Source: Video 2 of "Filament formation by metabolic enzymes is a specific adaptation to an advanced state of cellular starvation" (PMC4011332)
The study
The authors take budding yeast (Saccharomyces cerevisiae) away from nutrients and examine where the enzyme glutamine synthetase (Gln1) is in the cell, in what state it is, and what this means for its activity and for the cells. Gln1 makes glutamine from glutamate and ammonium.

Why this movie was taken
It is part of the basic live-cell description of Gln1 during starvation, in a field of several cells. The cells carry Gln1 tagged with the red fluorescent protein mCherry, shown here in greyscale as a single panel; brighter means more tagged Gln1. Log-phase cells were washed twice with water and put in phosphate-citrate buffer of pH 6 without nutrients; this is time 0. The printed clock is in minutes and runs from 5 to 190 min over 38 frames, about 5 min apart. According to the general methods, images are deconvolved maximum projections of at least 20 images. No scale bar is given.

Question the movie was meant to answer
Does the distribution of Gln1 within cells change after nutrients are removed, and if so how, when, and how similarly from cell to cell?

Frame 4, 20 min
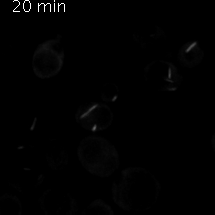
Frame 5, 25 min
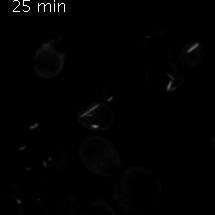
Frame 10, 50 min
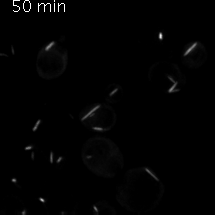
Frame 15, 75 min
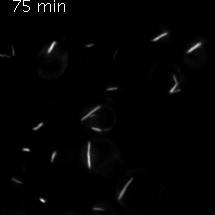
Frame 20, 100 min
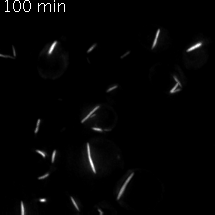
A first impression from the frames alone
Two separately grown rods meet, cross and align into one within about 15 min. Seen: two short rods grow apart from 25 to 55 min, touch in a V at 60 min, form a T or cross at 65-70 min, and look like one rod from 75 min onward. It stays single through many later orientations, including an open view at 170 min. Inference: lasting singleness through tumbling favours true lateral joining (zippering) over superposition. If so, coalescence is a route to thick rods alongside subunit addition. This differs from long-touching rods in other cells that never align, suggesting joining depends on length, freedom to rotate or contact geometry.

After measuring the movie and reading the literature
Two enzyme rods seem to join into one
In one starved yeast cell, two separately grown glutamine synthetase rods touch, cross for about 10 minutes and then appear as one brighter rod for the rest of the movie, though the signal does not fully prove that both rods are in it.

Starved yeast pack glutamine synthetase (Gln1) into rods. The question is whether two rods, once grown apart, can become one. The limits come first: this is one event in one cell, there is no z-stack or two-colour test, and the total-signal test is not decisive.

The observation holds. In a faint cell, two rods are seen apart from 25 to 55 min, the second only a spot at 30 min. They form a V at 60, a cross at 65 and a T at 70 min. From 75 min there is one rod, and 24 of 24 later frames never show two, through several orientations.

The signal mostly favours joining. The single rod carries 1.93 times the longer rod's earlier signal at 75 min, and 1.19 times the sum of both. Of 12 other linkable rods or rod groups, 11 grew 1.24-1.59-fold in that time; one new rod grew 5.15-fold. More telling, between 70 and 75 min one arm of the longer rod brightened about 1.65-fold, by roughly the brightness of the second rod, while the other arm did not. Only 1 of 131 comparable steps in other rods exceeded 1.5-fold, though these were whole-rod values.

Other numbers go against it. Extrapolating the pair's own growth puts the 75-min total midway between one rod and two, and the 90-min total nearer one. In a simulation, peak and total lean towards addition, cross-section is midway, and the 75-min ridge fits one rod. Totals also fall late, while the cell shifts.

I therefore put side-by-side joining at about 70%. Zippering as a motion is not seen: a T becomes a rod between two frames. Two unbonded rods lying parallel, or loss of one with growth of the other, remain possible.

Contact alone is not enough. Three rods in one cell stay tip to tip and unaligned, and a spur persists beside a long rod in another. In Video 4, after glucose, two parallel rods open and separate. No clear joining was found in 4 of 4 other movies, three of which could not test it. What decides the outcome is untested.

The source paper already states the principle, from electron microscopy and in vitro fibrils, and uses Video 2 only for variation in onset. Figure 6 supplement 1 shows only bulk filament signal. The nearest live result is joining of CTP synthase foci in starved yeast; side-by-side fusion is stated for human IMPDH filaments. What is left is one apparent live example for Gln1: a new case of a known kind.

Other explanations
1) Two rods held parallel by confinement, below resolution, without bonding (about 12%). For: width unchanged; in Video 4 parallel rods separate. Against: no separation over 115 min of tumbling; the Video 4 case follows glucose.
2) B dissolves or leaves and A grows (about 10%). For: A's extrapolated growth is not far below the 90-min total; joined-rod growth (248 units per frame) is close to the cell's earlier total growth, as it would be if A took all the material. Against: B is present at 70 min and absent at 75 min; the brightness rise is on one arm only.
3) Superposition at different heights (about 6%). For: maximum projection; a tilted B can look brighter without adding. Against: simulated overlap gives peak 114, observed 155-175; 24 of 24 frames single.
4) Exchange with a neighbouring rolling cell (about 2%). For: a dim rod of the neighbour moves away. Against: A and B stay in the same faint outline through contact.

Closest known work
Nearest: PMC8641951 (opened passages), starved budding yeast with Ura7-GFP; Fig. 6a live imaging shows pairs of foci joining into a larger structure, likened to lateral bundling in vitro. Same organism, stress and idea; different enzyme, and foci rather than resolved crossing rods.
PMC4011332 (source, opened passages): same enzyme and lateral-association principle, from EM, in vitro assembly and a model.
PMC6220823 (opened passages): live IMPDH filament fusion and fission in HeLa; states linear cytoophidia can fuse side by side or end to end, citing earlier work.
PMC7358136 (opened passages): yeast eIF2B filaments are bundles; build-up from small assemblies inferred from time course.
PMC4232767 (opened passages): cites Gou et al. 2014 (not opened) for serial fusion in mammalian cells.
PMC4885114 (opened passages): motility of yeast enzyme filaments; no fusion in the passages returned.
Left as new: one apparent live joining of two resolved Gln1 rods.

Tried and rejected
Neighbouring cell (x=28, y=148) as a second event: its dim companion rod moves far away by 70 min. Centre cell frames 2-3: two rods in a V (472 and 570) become one 20.6-px rod of 1519; possible tip-to-tip join, left open because of the 5-min gap, fast early growth and a remaining spur. Lower-left rods: in separate rolling cells. Video 4 crossing rods: one vanishes first during dissolution. Width as a sign of thickening: at the resolution limit. My first four control rods were a hand-picked set; replaced by all linkable ones.

